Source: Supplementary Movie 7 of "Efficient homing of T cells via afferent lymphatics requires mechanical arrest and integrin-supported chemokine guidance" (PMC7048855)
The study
The authors inject activated mouse CD4 T cells into the lymph vessel that drains into the popliteal (behind-the-knee) lymph node, and test which molecules the cells use to arrive, move and enter the node tissue.

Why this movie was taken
It compares two co-injected T cell populations, both pretreated with pertussis toxin (PTX), which blocks Gαi proteins and so chemokine receptor signalling. Green: wild-type (wt) cells. Red: 4Itg-/- cells, in which four integrin genes (Itgb1, Itgb2, Itgb7, Itgav) were knocked out by CRISPR/Cas9, so they carry no known integrin pairs. Blue: second harmonic generation, which shows collagen. Explanted node, kept at 37 °C, two-photon time-lapse. The supplement places the cells in the subcapsular sinus, the space under the node's capsule. Left panel: cells with their tracks; right panel: tracks alone, same colours. Clock printed (read as h:min:s), 0:00:00 to 0:40:14. Scale bar probably 50 µm (given for the matching figure, not for the movie).

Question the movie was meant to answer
How do T cells with and without integrins behave when chemokine receptor signalling is blocked in both, and do the two populations differ?

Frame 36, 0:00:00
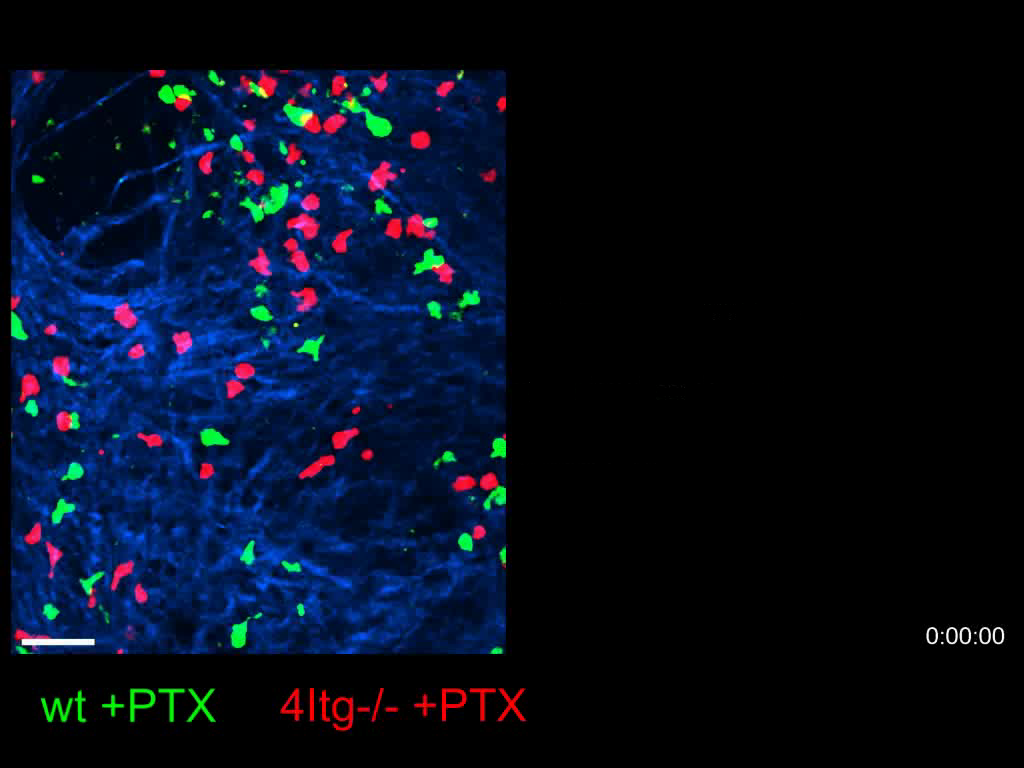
The popliteal node receives lymph through afferent vessels into the subcapsular sinus, a lymph-filled space lined by lymphatic endothelium beneath the collagen capsule. T cells delivered this way have to move along the sinus and cross its floor to reach the node's interior. From other work, chemokine receptors such as CCR7 signal through Gαi to polarise the actin cytoskeleton and to activate integrins, which couple that actin to ligands on neighbouring cells or matrix. Lymphocytes tightly confined in tissue can also crawl without integrins, by actin flow and squeezing.

With Gαi blocked by PTX in both populations, the comparison asks whether integrins still matter once chemokine guidance is gone: they might hold wild-type cells in place, or support residual crawling that 4Itg-/- cells cannot perform.

At the start, both populations have reached the same region and lie intermixed against the capsular collagen, many in loose groups, so neither has been excluded from it. Both include rounded cells, but also lobed or elongated ones: a branched wild-type cell and several stretched knockouts. Neither treatment has therefore forced every cell into a sphere. Such shapes could reflect active protrusion, or passive moulding by the surroundings. No tracks exist yet, so motility and any difference between the populations remain unknown.

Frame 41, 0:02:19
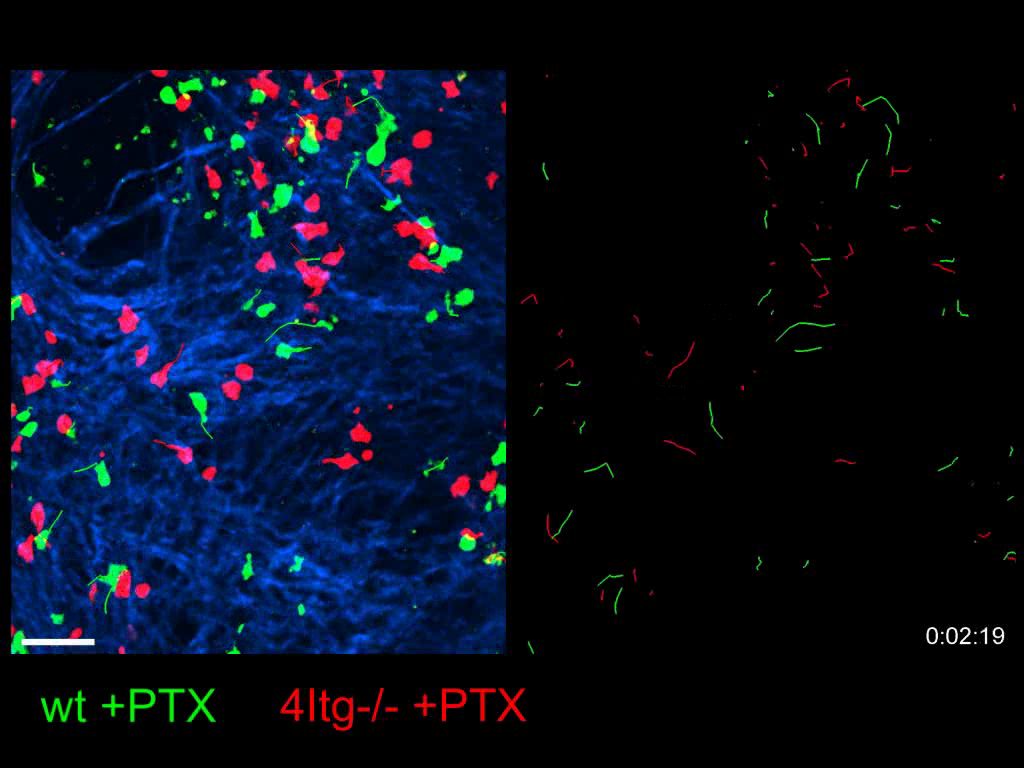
T cells of both populations are crawling, so neither Gαi signalling nor, in the knockouts, the deleted integrins are strictly required for movement here. PTX completeness cannot be checked from the movie. Neighbouring cells travel in different, even opposite directions while the collagen stays put, which argues for self-propulsion rather than fluid flow or tissue drift. The clearest movers of both genotypes have a broad front and a narrow trailing end, supporting active polarity over passive moulding of their shape.

Motility is uneven within each population. Two 4Itg-/- cells beside the collagen cover roughly 25–30 µm in just over two minutes (if the bar is 50 µm), similar to several wild-type cells, while other knockouts stay rounded in place and some wild-type cells barely move. Wild-type cells make more of the longer tracks, perhaps because integrins improve traction, but this is too early to call. The knockouts probably use actin flow, with friction or confinement in the sinus substituting for adhesion.

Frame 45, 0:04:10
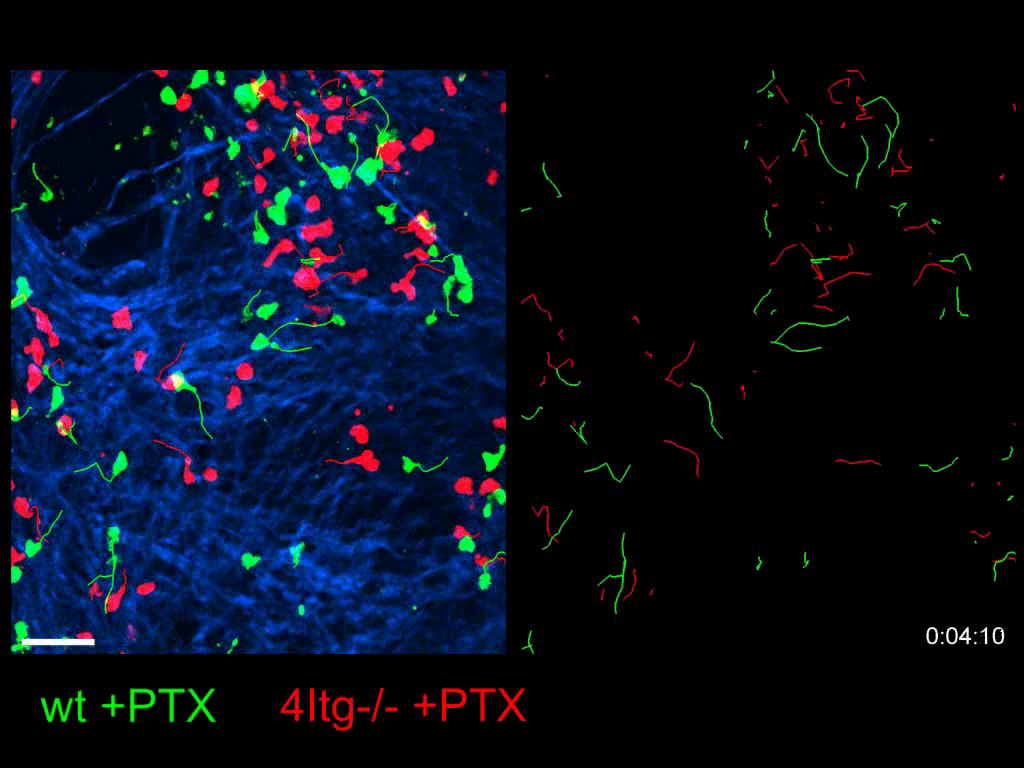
T cells of both genotypes keep crawling but turn sharply or pause, so their motion looks like a series of short persistent runs with no common heading. This fits internally generated polarity without a shared guidance cue, as expected if PTX has blocked chemokine sensing, though confinement alone could also scatter the paths.

One 4Itg-/- cell pushes a protrusion out of a knockout cluster and moves away by roughly 25 µm as a compact body; the thin line back to the cluster is its track, so its rear has released cleanly without integrins. Another advances until it meets a stationary pair of knockouts, and a third bends through almost a right angle. Integrin-free crawling is therefore not limited to the two early movers, which weakens the idea that integrins are needed for traction.

Wild-type cells still include the fastest migrants: one covers about 30 µm in under two minutes. Another converges on a knockout that has reversed and slowed, although their overlap may only reflect different depths. Several rounded knockouts scarcely move, so any genotype difference may lie in the fraction of motile cells rather than in their ability to crawl.

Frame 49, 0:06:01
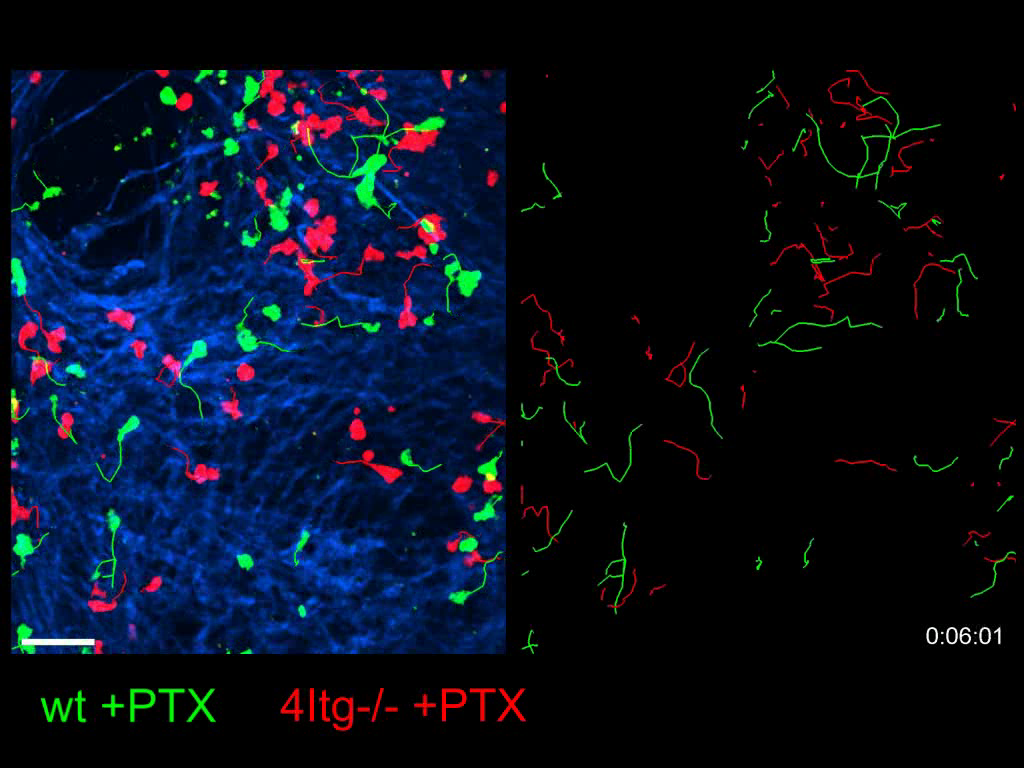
T cells of both genotypes keep crawling and turning without a common heading, and their encounters look mostly transient rather than adhesive. The wild-type cell that overlapped a knockout now leaves it behind, moving about 25 µm, while the knockout doubles back in a tight loop. They therefore passed each other, at similar or different depths, without lasting capture.

Integrin-free cells still reach comparable speeds. One 4Itg-/- cell turns away from its neighbours and runs roughly 20 µm, retracting a side lobe and then gathering its body at the front over a narrow rear. Another spreads into a wedge and squeezes past a stationary knockout. Such shape cycles suggest actin-driven protrusion with rear contraction, though neither is labelled.

Wild-type cells supply more of the long runs, several covering 20–27 µm, while nearly half of the knockouts hold position. Two wild-type cells also meet and stretch into one mass, possibly by integrin-mediated contact, although projection of cells at different depths could look the same.

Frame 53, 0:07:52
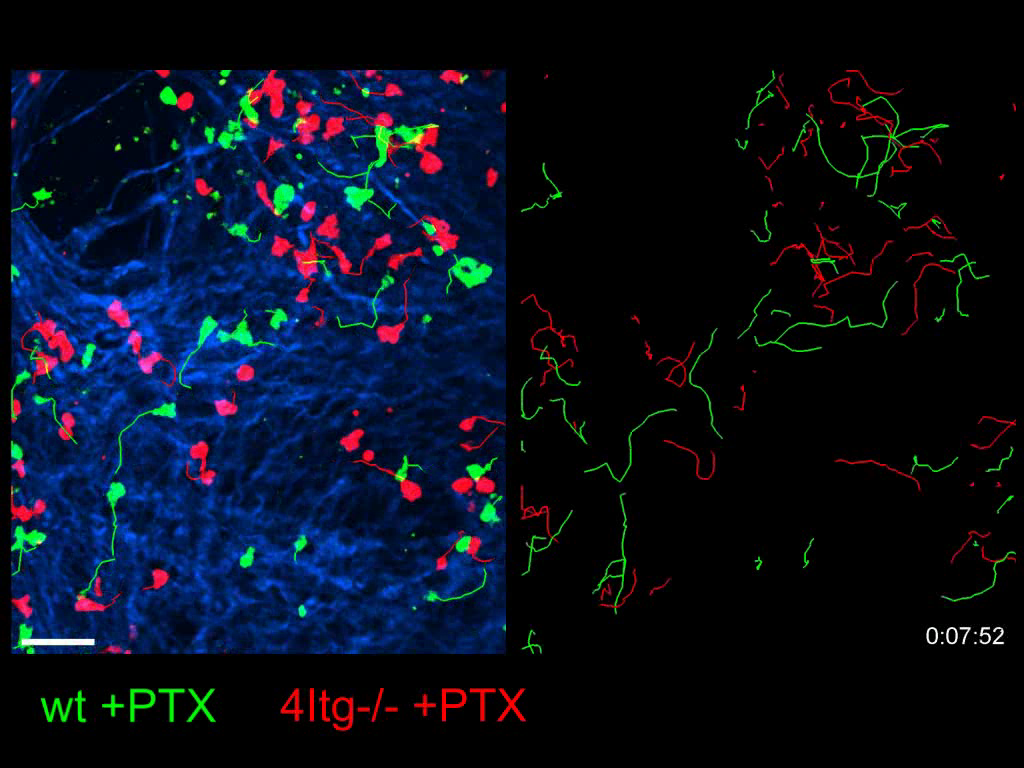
T cells of both genotypes keep crawling in short, turning runs, and their contacts come apart as they go. The two wild-type cells that had stretched into one mass separate: one moves off roughly 20 µm while its partner rounds up nearby. If they did adhere, integrins did not hold them for long. The packed knockout cluster also loosens as its members extend and shift, so whatever gathered them was not fixed adhesion either.

Among 4Itg-/- cells, one stretches and slips past a wild-type cell, advancing about 20 µm, and another completes a hairpin turn. Integrin-free cells can therefore still repolarise and change direction, probably by reorganising their actin cortex.

Several wild-type cells again make the longer runs: one veers through about 25 µm, and another advances about 20 µm. Yet some wild-type cells, like several rounded knockouts, barely move, so having integrins does not guarantee motility. Any difference still looks like one of degree.

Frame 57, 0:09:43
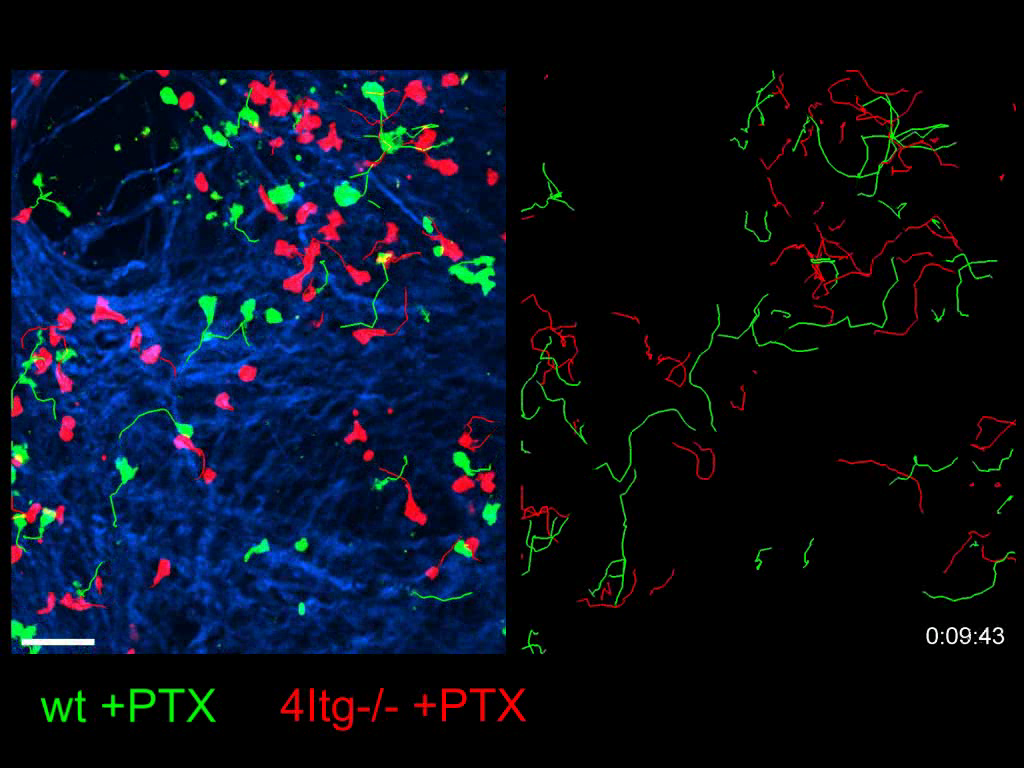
T cells of both genotypes still migrate in short runs, and some now switch between stationary and motile states. A wild-type cell that had hardly moved elongates and shifts by about 13 µm, so at least some immobile cells were pausing rather than dead or unable to polarise.

Contact slows some cells without clearly trapping them. A small wild-type cell runs about 17 µm within a minute, then stays where it overlaps an arriving knockout. Brief adhesion, obstruction or overlap at different depths could all explain that stop. Another wild-type cell advances about 20 µm until it meets a knockout stretching toward it.

The 4Itg-/- cells keep reshaping: one turns away from a wild-type neighbour and elongates, while another flattens and slows after its bend. These runs cover about 16 µm, a little below the best wild-type runs of about 20 µm, which fits reduced traction but is a small gap. Yet two large, rounded wild-type cells stay put, so integrins could also hold cells in place.

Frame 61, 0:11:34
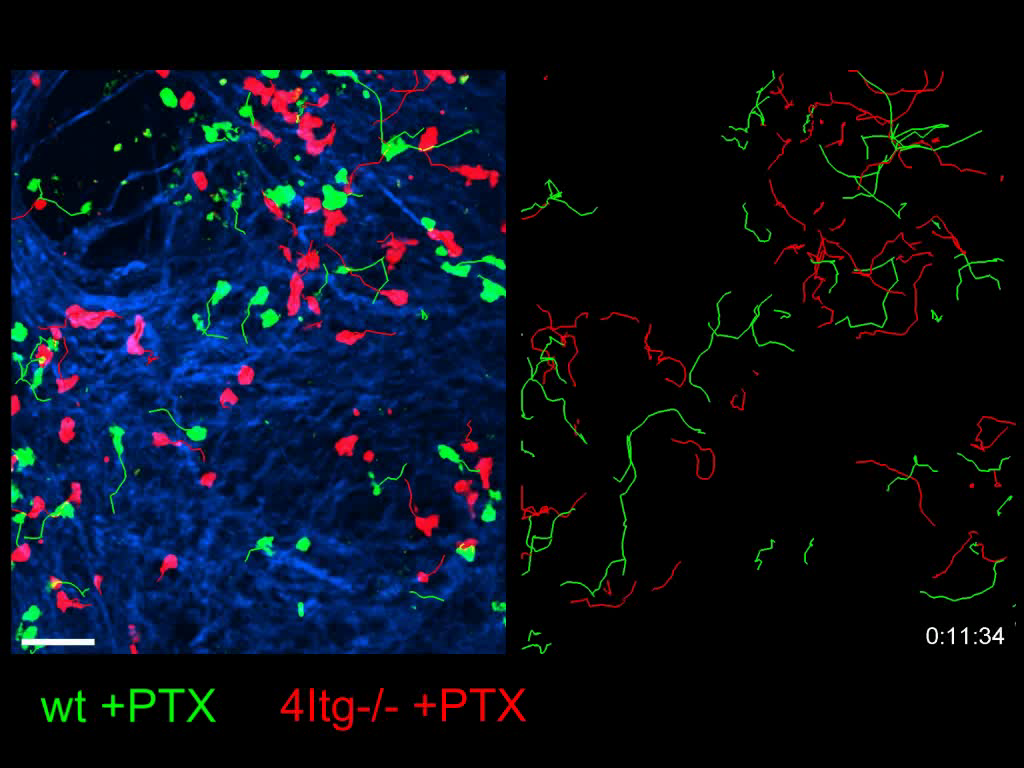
T cells of both genotypes keep crawling, and mixed contacts again break apart. The wild-type cell that had stopped over a knockout leaves steadily, covering about 28 µm while the knockout stays behind, so neither lasting adhesion nor obstruction held it. Elsewhere a touching wild-type and knockout pair separates in opposite directions, the knockout going farther (roughly 17 against 9 µm).

Integrin-free cells match the wild-type runs this time. One 4Itg-/- cell travels about 30 µm in under two minutes and crosses that wild-type cell's path, and another moves over 20 µm away from a wild-type group. The shorter knockout runs noted earlier therefore do not show a fixed limit on traction. Probably actin flow against confining surfaces suffices, in bursts.

Two wild-type cells crawl slowly side by side with narrow rears, while the two large, rounded ones remain parked. With integrins present, motility still varies widely, so the populations overlap rather than separate clearly.

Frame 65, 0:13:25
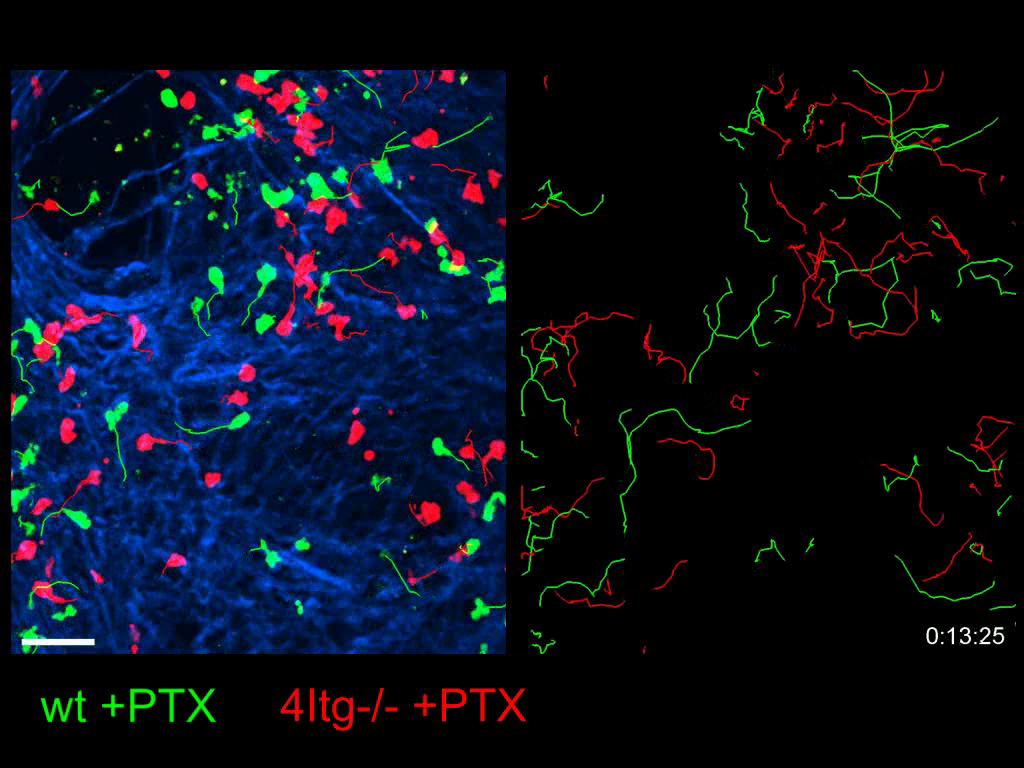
T cells of both genotypes keep crawling, and one 4Itg-/- cell pulls itself out of a knockout cluster by front advance followed by rear release. Its broad front moves out while a thick neck of cell body still reaches back to the cluster; within about a minute and a half the neck has tapered and drawn in, and the body has shifted 15–20 µm. The thin line left behind it is track. Without integrins to anchor it, its rear was held only briefly, perhaps by crowding or other adhesion molecules, and contraction of the rear probably freed it.

Wild-type cells again supply the smoothest run: one covers about 30 µm along a gentle curve, passing a slow knockout pair, and another covers about 27 µm. The longest knockout runs reach only 16–18 µm this time, and two recent knockout runners slow and become more compact, consistent with motility in bursts.

One of the two large, parked wild-type cells creeps about 12 µm while the other only changes shape, so at least one was not permanently anchored. The side-by-side wild-type pair still advances with narrow rears, by roughly 10–16 µm. The populations continue to overlap, with wild-type cells ahead in this interval.

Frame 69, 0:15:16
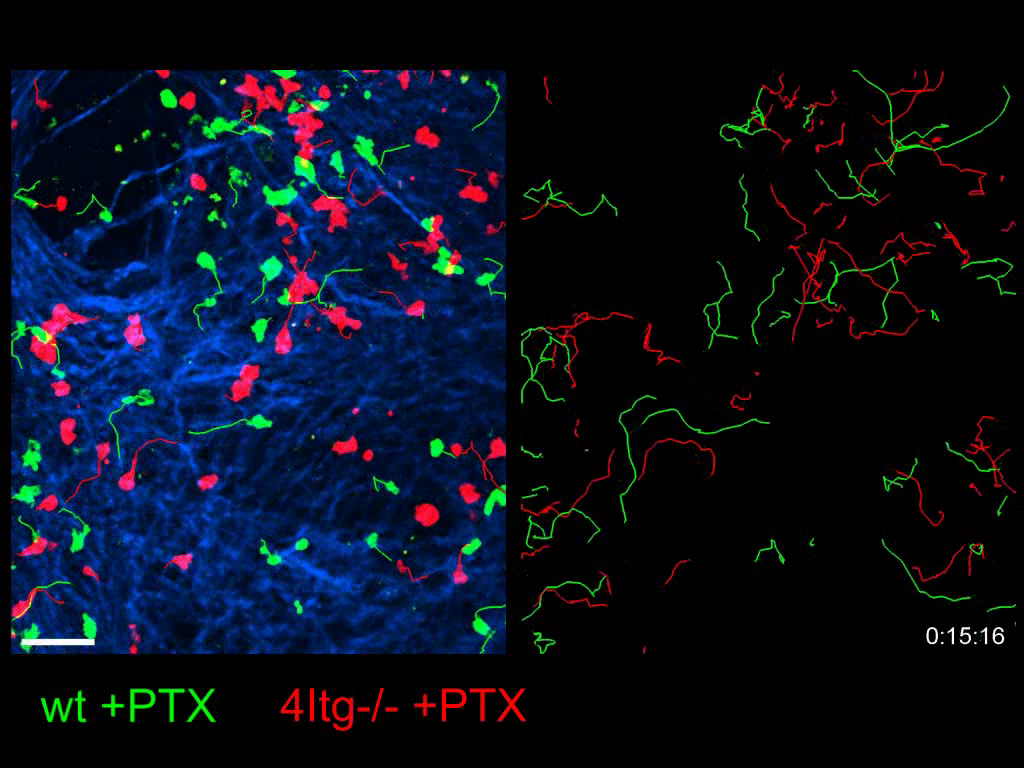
T cells of both genotypes keep crawling and turning. The 4Itg-/- cell that pulled out of the knockout cluster advances about 10 µm more as a compact body with a short tapered rear, then stalls. Only its track joins it to the cluster, so its rear is free and the stall is not a tether; integrin-free cells can finish the detachment step and still pause. A wild-type cell passes through that same region, thinning as it covers roughly 27 µm and reappearing beyond the knockout's path; it may have squeezed between cells or crossed at another depth.

Elsewhere a knockout turns nearly a right angle and runs about 30 µm, the longest run of either genotype here, its front broad and its rear narrow. A turning wild-type cell covers about 16–20 µm, while the earlier smooth wild-type runner slows. Two knockouts come into close contact, again without integrins. One large, previously parked wild-type cell creeps about 16 µm, so its stop was reversible. The populations still overlap.

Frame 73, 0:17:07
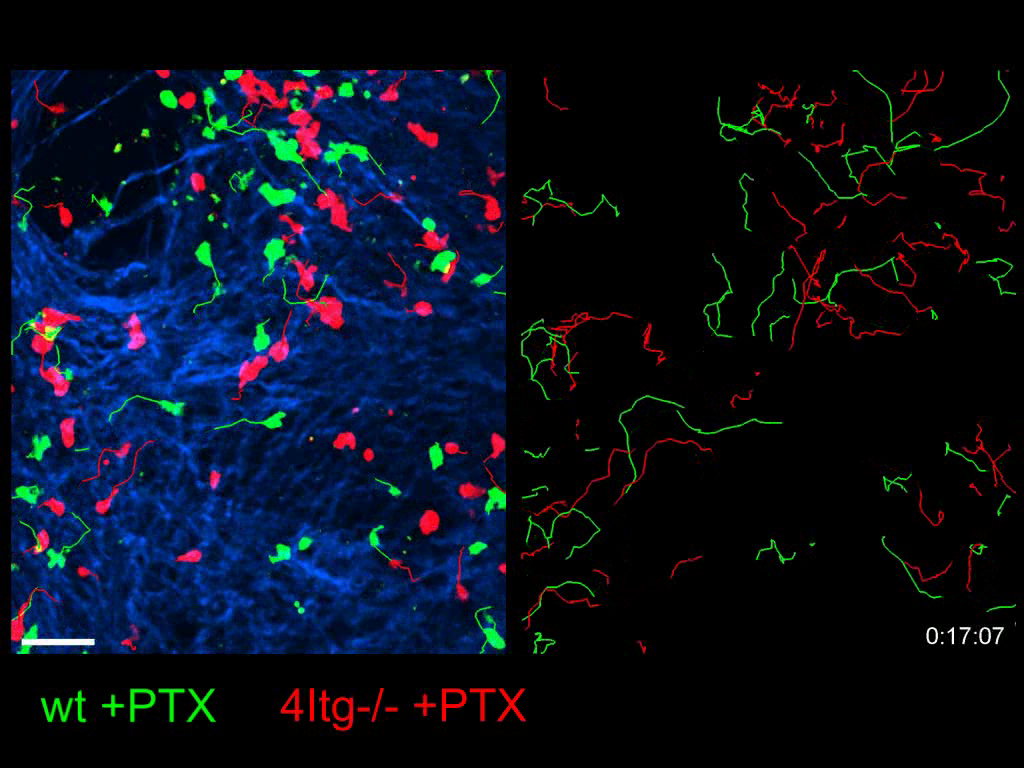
T cells of both genotypes keep crawling, and the stalled 4Itg-/- cell that had left the knockout cluster becomes part of a new contact. It advances only a few micrometres with its body compact, while a second knockout elongates toward it by roughly 11–16 µm until they touch end to end.

Elsewhere a knockout extends roughly 20 µm out of its cluster to meet a rounded one. Integrins are thus not needed to bring cells into contact, although crowding, other adhesion molecules or chance could explain these meetings.

The knockout that had just turned continues for about 24 µm, matching a wild-type cell that gathers its branched body and advances about 24 µm. Another wild-type cell crawls about 20 µm past a knockout group, broad in front and narrow behind, to join other wild-type cells. The populations still overlap in reach and polarity.

